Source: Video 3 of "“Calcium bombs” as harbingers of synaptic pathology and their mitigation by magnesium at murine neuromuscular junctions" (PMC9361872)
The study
The authors isolate mouse muscles with their nerve attached, block acetylcholinesterase with the organophosphorus compound omethoate, stimulate the nerve, and examine muscle force, calcium and the state of the neuromuscular junctions (NMJs).

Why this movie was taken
It is part of the calcium imaging of nerve-stimulated muscle under omethoate. A flexor digitorum brevis muscle was loaded with the calcium indicator Fluo-4 (green, brighter when calcium rises), after 1 h in 150 µM omethoate and with 0.5 µM µ-conotoxin GIIIB, which blocks muscle action potentials. The single panel shows two muscle fibres, with two NMJs in view, not marked in the frames. The nerve is stimulated once at 20 Hz for 0.5 s; the legend places frame 25 before, frame 50 during, and frames 75 and 100 after stimulation. Images were captured at 50 frames per second. Mouse genotype and scale are not given for this movie; no clock is printed.

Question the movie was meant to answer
Does Fluo-4 fluorescence in the fibres change with nerve stimulation, and if so where, when and for how long?

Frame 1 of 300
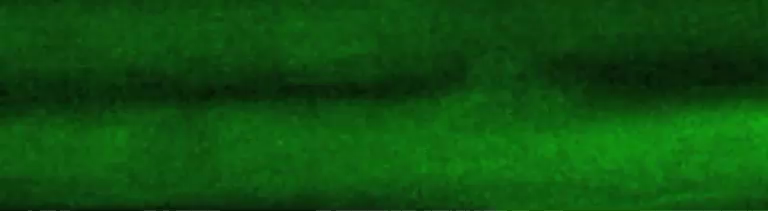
Two muscle fibres of the mouse flexor digitorum brevis lie side by side, each a long multinucleate cell that normally receives its motor axon at a single NMJ. Ordinarily, acetylcholine opens nicotinic receptors at the endplate, and the resulting depolarisation triggers a sodium-channel action potential. This spreads along the fibre and into the T-tubules, where Cav1.1 voltage sensors open ryanodine receptors and the sarcoplasmic reticulum releases calcium along the whole cell. Acetylcholinesterase ends each transmitter pulse within milliseconds.

Here both ends of that chain are altered. Omethoate inhibits the esterase, so acetylcholine should linger and keep receptors open, while µ-conotoxin blocks the muscle sodium channel Nav1.4, so the fibres should not fire action potentials or twitch. The ten nerve impulses will therefore test whether prolonged receptor activation alone raises calcium, and whether the rise stays at the junctions.

For now the fibres appear to be at rest: Fluo-4 gives a diffuse signal along both. The upper fibre has one broad, faintly brighter patch near its middle, too weak and soft-edged to call an NMJ. The lower fibre is brighter overall, especially toward one end, but with a single-wavelength dye either feature may reflect loading, thickness or focus rather than higher calcium. A faint patch of signal bridges the dark gap between the fibres; it could be junctional tissue, but one frame cannot show that.

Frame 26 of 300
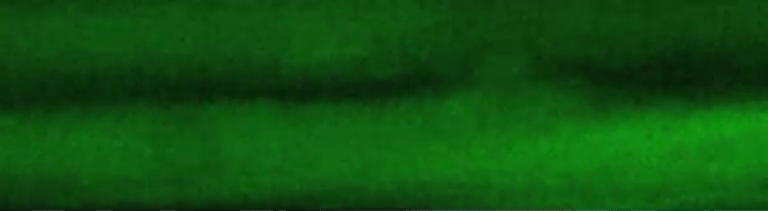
The fibres stay at rest through this half-second (25 frames at 50 per second), which the legend places before stimulation. Fluo-4 holds steady along both cells apart from frame-to-frame flicker, and neither fibre shortens. Resting calcium is probably held low by SERCA pumping it back into the sarcoplasmic reticulum while the ryanodine receptors stay mostly closed.

Motor terminals at rest still release single quanta of acetylcholine now and then, and with the esterase inhibited each should act for longer. If any occurred here, they raised no visible calcium at either junction. This brief window cannot exclude rare events, nor a steady calcium elevation built up during the hour in omethoate, since there is no untreated fibre for comparison.

The brighter end of the lower fibre and the faint bridge between the cells both persist, so they are standing features rather than passing calcium signals. The lack of movement does not yet test the conotoxin block, because the nerve has not been driven.

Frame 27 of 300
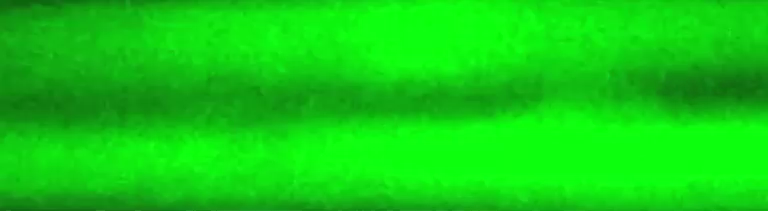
Both fibres flood with calcium within one frame interval, about 20 ms, which fits the first nerve impulse although its onset is not marked. Fluo-4 rises along the whole visible length of each cell, most strongly in the middle of the upper fibre and toward the already brighter end of the lower. Saturation there hides the peaks, so I cannot yet assign them to the NMJs.

Calcium diffusing from the endplates could not travel this far so quickly. Depolarisation probably spread electrically and opened ryanodine receptors through Cav1.1. Either some action potentials escaped the conotoxin, or endplate potentials enlarged by esterase inhibition spread passively along these short fibres.

The gap and its bridge also shift along the fibre axis, so the tissue moved. These fibres may have twitched, or neighbours dragged them. The brighter gap probably includes out-of-focus light from other responding fibres. My expectation of a strictly local, motionless response now looks wrong.

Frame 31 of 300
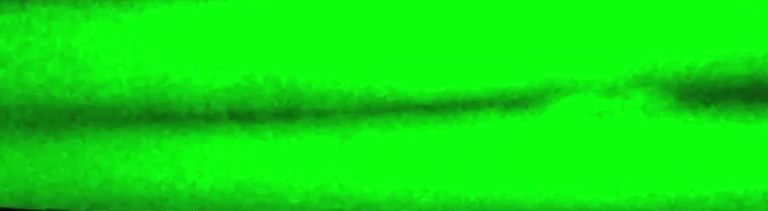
The upper fibre keeps gaining calcium over these 80 ms, while the dimmer end of the lower fibre pauses. At the dimmer end of the upper fibre the signal creeps up through frames 28-30 and then jumps at frame 31; the same end of the lower fibre sags by about a tenth until frame 30 before starting to recover. The two abrupt steps, at frames 27 and 31, are 80 ms apart, whereas impulses at 20 Hz are 50 ms apart, so they do not simply mark successive impulses. The fibres also lurch further along their axis at frame 31, so movement contributes to the second step.

In the upper fibre the saturated zone widens from its middle toward both ends, as release outpaces clearance by SERCA and cytosolic buffers. Passive decay of the endplate potential is a poor explanation for the gradient, because these short fibres are described as isopotential (PMC9826304). Extra calcium supplied near the endplates, a steep dependence of release on voltage, uneven dye loading or focus could each produce it. Because the whole visible length brightened within one frame, the widening need not be a travelling calcium wave.

The gap narrows, tilts and sharpens as the fibres move, probably through contraction, so some of its earlier brightness was likely motion blur. A small bulge on the lower fibre now stands out at the bridge; it may be junctional, but is unproven.

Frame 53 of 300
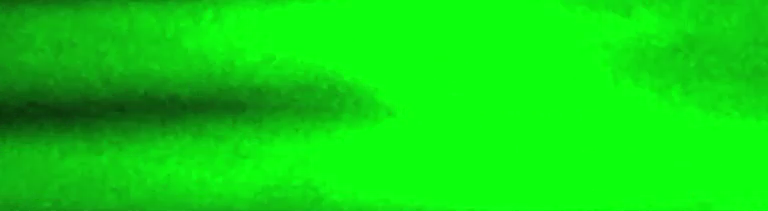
Fibre-wide calcium peaks early in the train and then sags at the dimmer ends, while the middle of both cells stays saturated. The lower fibre's dimmer end peaks near frames 33-35, falls by frames 37-39 and then roughly holds. The upper fibre's dimmer end stays at its ceiling until about frame 40 and declines steadily to frame 50, the legend's during-stimulation frame; its opposite end dims only from about frame 49. At frame 53 Fluo-4 drops sharply at both unsaturated ends at once. That synchronous fall suits the end of the train: if the first impulse came just before frame 27, half a second of stimulation ends near frame 52.

Distal release probably weakens during the train as sustained endplate depolarisation inactivates any unblocked sodium channels, or as transmitter depression and receptor desensitisation shrink the endplate potentials, letting SERCA catch up. The two fibres decline on different schedules, so each junction or cell probably fails at its own pace. Lingering acetylcholine could keep calcium high in the middle through receptor entry and sarcoplasmic reticulum release.

From about frame 36 the gap at the bridge fills, and one saturated zone joins the two cells. It still covers about half the visible tissue at frame 53, so neither NMJ can be located, and movement, defocus and glare probably contribute to the filled gap.

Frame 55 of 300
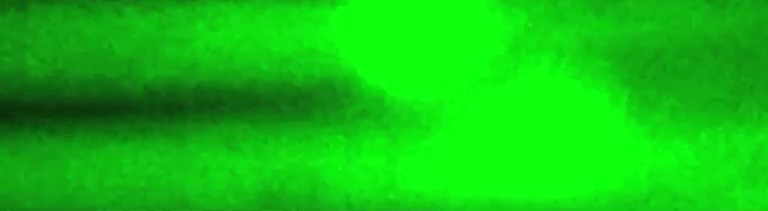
Calcium clearance now overtakes release away from the junctions, leaving a hotspot emerging in each fibre. Within 40 ms the saturated area halves, shrinking from its edges until two lobes remain, joined only by a narrow neck: a smaller one near the middle of the upper fibre and a larger one in the lower fibre, offset along its length. If the first impulse came near frame 27, the tenth fell near frame 50, so this rapid fall probably follows the end of firing, as SERCA and buffers such as parvalbumin take up calcium.

The hotspots are probably the two NMJs, where uncleared acetylcholine may keep receptors open, admitting calcium and perhaps triggering store release. They could also simply be the sites of highest peak calcium, still decaying under saturation; how long they last will help decide.

The lower fibre's bright end also falls sharply, so it is not the persistent site. Neither hotspot is centred where the bridge last stood, so the bridge is not a reliable marker of a junction, and overlapping glare from two neighbouring hotspots probably helped to fill the gap.

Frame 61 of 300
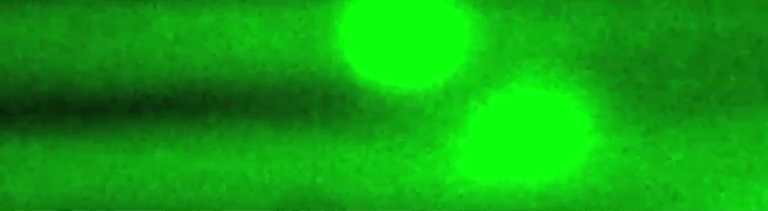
Both fibres go on clearing calcium, but clearance at the hotspots slows, exposing a compact, longer-lived component in each cell. The two saturated zones separate at frame 56, shrink fastest up to about frame 57 and then more gradually. The lower one loses its extensions along the fibre until it is rounded and similar in area to the visible part of the upper one. The rest of each cell loses roughly half or more of its rise between frames 50 and 61, as SERCA and cytosolic buffers presumably remove the calcium released during the train, but its Fluo-4 is still about 1.7-2.1 times the resting level.

The compact shape and the single site in each fibre strengthen the case for two endplates, which in mouse muscle are compact patches. What keeps calcium high there is open: receptors still held open by uncleared acetylcholine, nearby store release, or a higher peak that is taking longer to decay. Steep borders cannot decide, because saturation sharpens any edge and buffered calcium would spread little in a tenth of a second. Saturation also hides the interior: a shrinking edge marks a falling periphery, not how quickly calcium at the centre is declining.

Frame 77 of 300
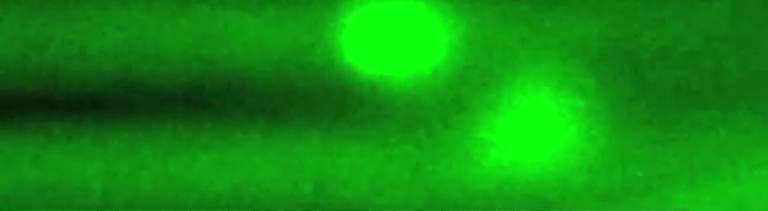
Calcium stays high at both presumed NMJs about half a second after the train's likely end, but the two junctions are now recovering at different rates. Over 320 ms the lower fibre's saturated zone loses about 60% of its area and gains a soft halo, while the upper one loses about a third. The surrounding cytoplasm is also still recovering, losing roughly another quarter to a third of its remaining rise, and its Fluo-4 stays about 1.5-1.8 times the resting level.

Uncleared acetylcholine is probably escaping by diffusion as receptors close or desensitise, letting calcium removal overtake entry. Endplate currents without esterase usually last tens of milliseconds, though repetitive release can prolong them. With another esterase inhibitor, donepezil, endplate Fluo-4 in this muscle also stayed high for several hundred milliseconds after a train (PMC9826304), so a tail of this order is not peculiar to these cells. It may also involve store release, perhaps through IP3 receptors, or slow local clearance. The junctions may differ in transmitter release, dye loading or focal depth.

The facing edges retreat most, perhaps as overlapping glare fades.

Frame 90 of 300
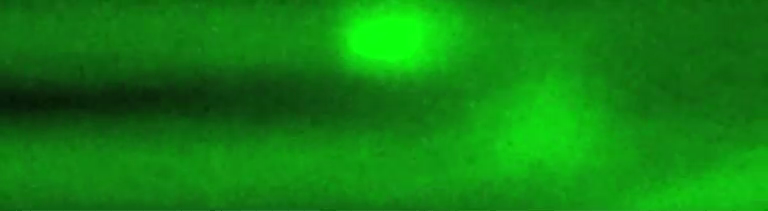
The lower fibre's presumed NMJ drops out of saturation, leaving a dim patch that is still clearly brighter than the surrounding cytoplasm about 0.8 s after the train's likely end, while the upper junction lags behind. The lower saturated core breaks up around frames 83-86. With saturation gone, its true decline is visible: it fades largely in place, with no wave spreading along the fibre. The cytoplasm elsewhere falls more slowly, losing about a sixth to a fifth of its remaining rise, so recovery is fastest at the junction, probably by SERCA uptake, buffering and diffusion once calcium entry or release wanes.

The upper junction keeps a saturated core that shrinks by more than half and gains a soft halo, roughly resembling the lower one about 0.2 s earlier. Both may therefore follow similar recovery from different peaks, or the upper receives calcium for longer. Neither receptor entry nor store release can be singled out.

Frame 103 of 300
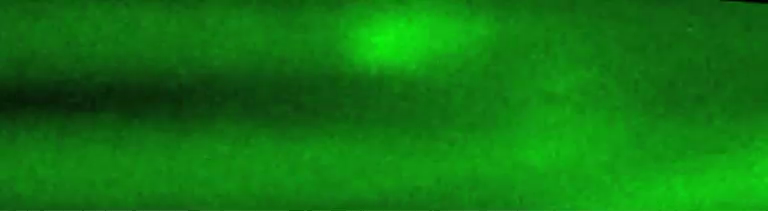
The upper fibre's presumed NMJ now clears its calcium too, about 1 s after the train's likely end. Its saturated core shrinks steadily and is essentially gone by frames 101-103, leaving a dimmer patch that still stands well above the cytoplasm. The lower junction lost its core around frames 83-86, so the upper trails by about 0.3 s, slightly more than I estimated. The lower patch meanwhile fades to a faint smear. Both junctions therefore recover, probably as receptor current and any store release wane and SERCA and buffers remove the remainder. A similar course with a delay still fits either a higher peak or longer calcium supply at the upper one.

As the upper core dims, a weak tail shows along the fibre axis. Calcium may be diffusing there, or fading glare may be revealing an uneven endplate. However, the lower patch drifts slightly the same way and the lower fibre's bright end also shifts, so slow mechanical relaxation could contribute. Neither fibre shows a wave spreading beyond its junction.

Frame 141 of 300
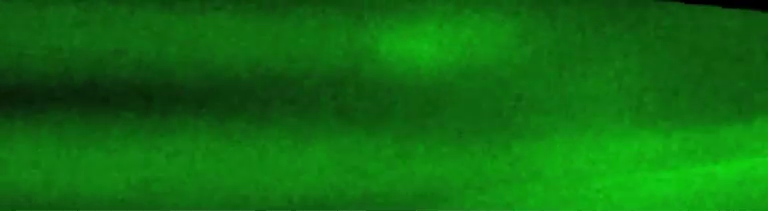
Calcium removal at the upper fibre's presumed NMJ slows toward a tail, about 1.8 s after the train's likely end. The patch's excess over its surroundings drops quickly until about frame 122 and then changes little to frame 141, when it is still about one and a half times as bright as the cytoplasm beside it. A broad, fainter patch stood at a matching site, relative to the bridge, at rest, so part of this contrast may be standing structure or uneven dye, but the present excess is several times larger and calcium there is probably still raised. As free calcium falls, SERCA slows, while buffers and dye give back bound calcium; a small continuing leak through receptors or stores would look the same. The cytoplasm of both fibres also keeps falling, yet its Fluo-4 is still about 30% above the resting level, so recovery is incomplete beyond the junctions too.

The lower junction's patch is no longer distinct from that fibre's bright end, which widens and changes shape. Because this comes with displacement, it looks like tissue moving through focus rather than renewed release.

The upper patch and its tail shift together along the axis, which favours slow mechanical relaxation and an uneven endplate over the diffusion I suggested, although the moving straight image border suggests that frame alignment adds to the shift.

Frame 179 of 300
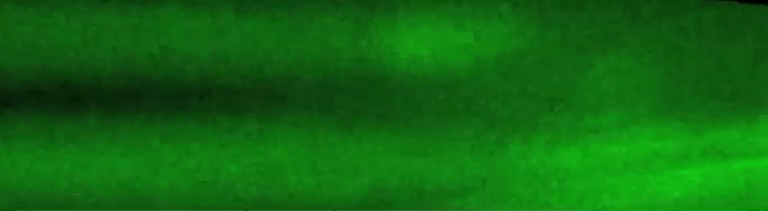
The upper fibre's presumed NMJ keeps losing calcium, but very slowly, and about 2.6 s after the train's likely end it remains nearly half as bright again as the surrounding cytoplasm. Its Fluo-4 patch dims mostly between frames 141 and 160, then changes little beyond flicker, so the near-plateau I described at frame 141 was a slow stretch of the decline rather than a settled level. That continued fall favours residual calcium being cleared as SERCA works at low free calcium and buffers unload, or a leak that is itself waning, over a constant leak. Slight bleaching could add to it. The cytoplasm eases down as well, to roughly 20-30% above rest.

The patch stays compact and fades in place, with no sign of calcium spreading along the fibre and no second rise, so the single train has not triggered a self-sustaining release there. The lower fibre's junction still cannot be separated: its bright end shows shifting lengthwise streaks, which suit tissue settling through focus better than new calcium release.

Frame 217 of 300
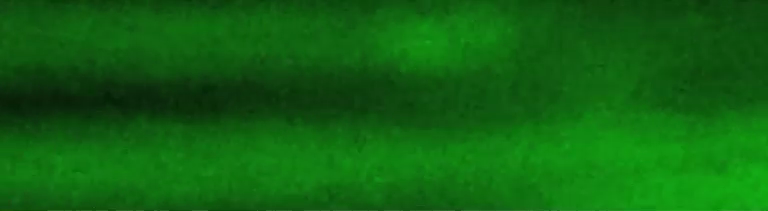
The upper fibre's presumed NMJ loses roughly another sixth of its Fluo-4 excess by about frame 200 and then holds level, still about 40% brighter than its surroundings 3.3 s after the train's likely end. Any remaining clearance is now very slow. This could be residual calcium balanced between weak SERCA uptake, unloading buffers and a small leak. Mitochondria, which cluster under endplates in other work, might also hand calcium back slowly, but nothing here tests that. The upper fibre's cytoplasm has also levelled off, at roughly a fifth above rest.

The lower fibre's bright end loses its lengthwise streaks, gradually from about frame 192 and almost completely by frame 211, leaving a smooth, somewhat dimmer glow. Because the streaks blur as the fibre boundary shifts, tissue is probably still settling through focus, although slow calcium decline could contribute. That continuing movement limits any comparison with rest: part of the upper patch may be the endplate structure or uneven dye that was faintly visible then, now in a different focal position. Neither fibre shows renewed release.

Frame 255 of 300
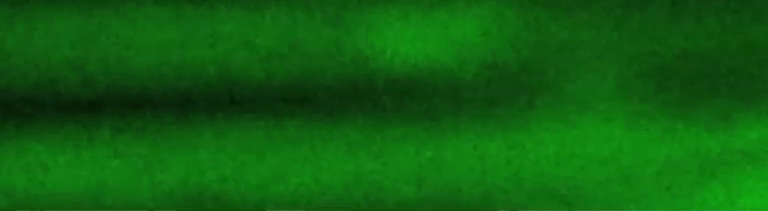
The upper fibre's presumed NMJ keeps its Fluo-4 excess about 4.1 s after the train's likely end, so any remaining local calcium is clearing too slowly to see, or the patch is no longer elevated. Over these 0.76 s its contrast with the cytoplasm hardly changes. A waning leak or slow SERCA uptake should dim it, whereas a standing endplate feature or uneven dye should not. A faint patch at the matching site at rest supports a structural share. The contrast is still about twice what it was at rest, however, so a slow calcium tail or a change of focus must account for the remainder.

The lower fibre's bright end recedes gradually toward its far edge, while the gap beside it widens and darkens. Because the fibre border itself moves, tissue settling or defocus probably explains most of this, with calcium decline a possible smaller part. Faint streaks return there, around frames 236-249, again suggesting shifting focus. Neither fibre shows a new calcium rise or a spreading wave.

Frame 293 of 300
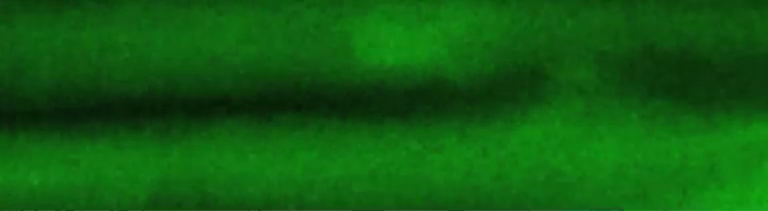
Neither fibre releases calcium anew, and by about 4.9 s after the train's likely end the visible changes are mostly mechanical settling. The upper fibre's presumed NMJ keeps its Fluo-4 excess at the same size and contrast, drifting slightly along the fibre together with the bridge. Slow calcium clearance should have lowered it, so a standing feature or a very slow tail remains the choice.

The gap darkens gradually on both sides of the bridge and tilts as the fibre borders move, probably through slow relaxation and refocusing; less stray light as calcium falls could add a little. The tissue drifts back toward its resting place but is not there yet: the bridge still stands about a tenth of the visible fibre length away from it. Contraction localised to NMJs and slow to relax is known from other muscles with blocked esterase (PMC9826304) and could explain this, although frame alignment may contribute. The bridge narrows but survives at low calcium, so some standing tissue lies there, of unknown identity.

Within this recording, most of the fibre-wide calcium response was brief and the presumed junctional response outlasted it by about a second, without re-igniting.

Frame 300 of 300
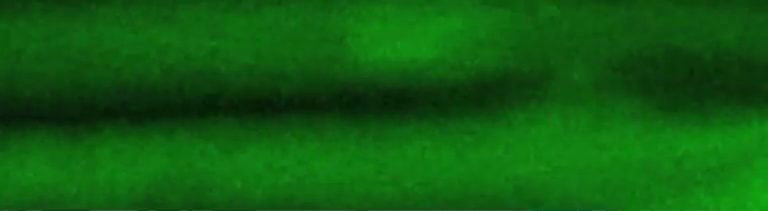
Neither fibre visibly changes its calcium over these last 140 ms, about 5 s after the train's likely end. Both cells have settled without fully returning to the starting state: cytoplasmic Fluo-4 remains roughly 20-30% above its resting level, although the gap between the fibres is no brighter than at rest along most of its length. Incompletely cleared calcium could explain this, as could fibres that are still displaced and in a different focus. The upper fibre's presumed NMJ keeps its Fluo-4 excess, about twice its resting contrast, with an outline that varies from frame to frame, so residual calcium and structure remain unresolved. The standing bridge between the fibres also persists.

The absence of a second rise shows that one train did not leave either cell in a visibly self-renewing release state within this recording. Most of the fibre-wide rise faded during and soon after the train, whereas the presumed junctions stayed high for about another second, which fits prolonged transmitter action at endplates. Without an untreated fibre, though, this movie alone cannot attribute that persistence to esterase inhibition, or separate receptor entry from store release.

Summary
A motor nerve impulse normally opens endplate acetylcholine receptors, triggers a muscle action potential and releases calcium from the sarcoplasmic reticulum. Here omethoate should prolong acetylcholine's action, while conotoxin should block the action potential.

Both fibres rested until about 0.52 s. At 0.54 s (frame 27) Fluo-4 rose at least twofold along the whole visible length of each cell within about 20 ms, too fast for calcium diffusion, and the tissue moved. Depolarisation probably spread electrically. The signal peaked near 0.66-0.8 s and then sagged at the dimmer ends during the train, first in the lower fibre, later and further in the upper. From frame 53 it fell sharply throughout the unsaturated parts of both cells, probably because the train had ended.

From about 1.1 s, one hotspot remained in each fibre, probably at the NMJs. The lower lost its saturated core by about 1.7 s and the upper by about 2.0 s, as calcium supply presumably waned and SERCA and buffers cleared the remainder. The upper fibre kept a weak patch to 6.0 s. Neither fibre showed a second rise, but neither returned fully to its resting signal or position.

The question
Yes: Fluo-4 fluorescence changes with nerve stimulation. Frames 1-26 are steady; frames 27-52 show a rise along both fibres, strongest in their middle and toward the lower fibre's bright end. Away from the hotspots roughly half or more of the rise clears by frame 61 and about two thirds by frame 77. The rest declines slowly to a level roughly 20-30% above rest at the end. The presumed NMJs stay bright longer, fading mainly between frames 55 and 103, to about 1 s beyond the train's likely end.

The movie answers whether and when clearly, but where and how long only partly: the NMJs are unmarked, saturation hides peaks, and movement shifts focus. The upper patch has a faint counterpart at rest, so part of its late contrast may be structure. This movie has no untreated fibre. In other work on this muscle, NMJs with conotoxin but a working esterase showed no calcium signal, and another esterase inhibitor, donepezil, gave a prolonged one (PMC9826304). That supports esterase inhibition as the cause without proving it here.

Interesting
First, calcium rose along both fibres and tissue moved despite conotoxin. The dose, 0.5 µM, is below the 1-2 µM used to block action potentials and contraction in this muscle in other work (PMC9826304), so some Nav1.4 channels may have carried action potentials. Alternatively, enlarged endplate potentials spread passively through these isopotential fibres. I am confident of the rise, unsure of its cause. Membrane-potential recording with more conotoxin would help; blocking contraction with a myosin inhibitor would remove motion.

Second, distal calcium began falling before the train's likely end, on a different schedule in each fibre. Receptor desensitisation, transmitter depression or sodium-channel inactivation could explain this; movement could contribute. Confidence is moderate, since stimuli are unmarked. Timed stimulus markers with endplate potential recording could separate these.

Third, the upper hotspot outlasted the lower by about 0.3 s and left a patch with about twice its resting contrast, while the tissue stayed displaced by about a tenth of the visible length. The junctions may differ in transmitter release or calcium clearance, or only in peak, dye or focus; lasting displacement could be slow relaxation of a contracture near the endplates or frame alignment. The delay in losing saturation is clear, its meaning uncertain. Unsaturated ratiometric imaging with labelled receptors, with and without receptor or IP3-receptor block, would test it.

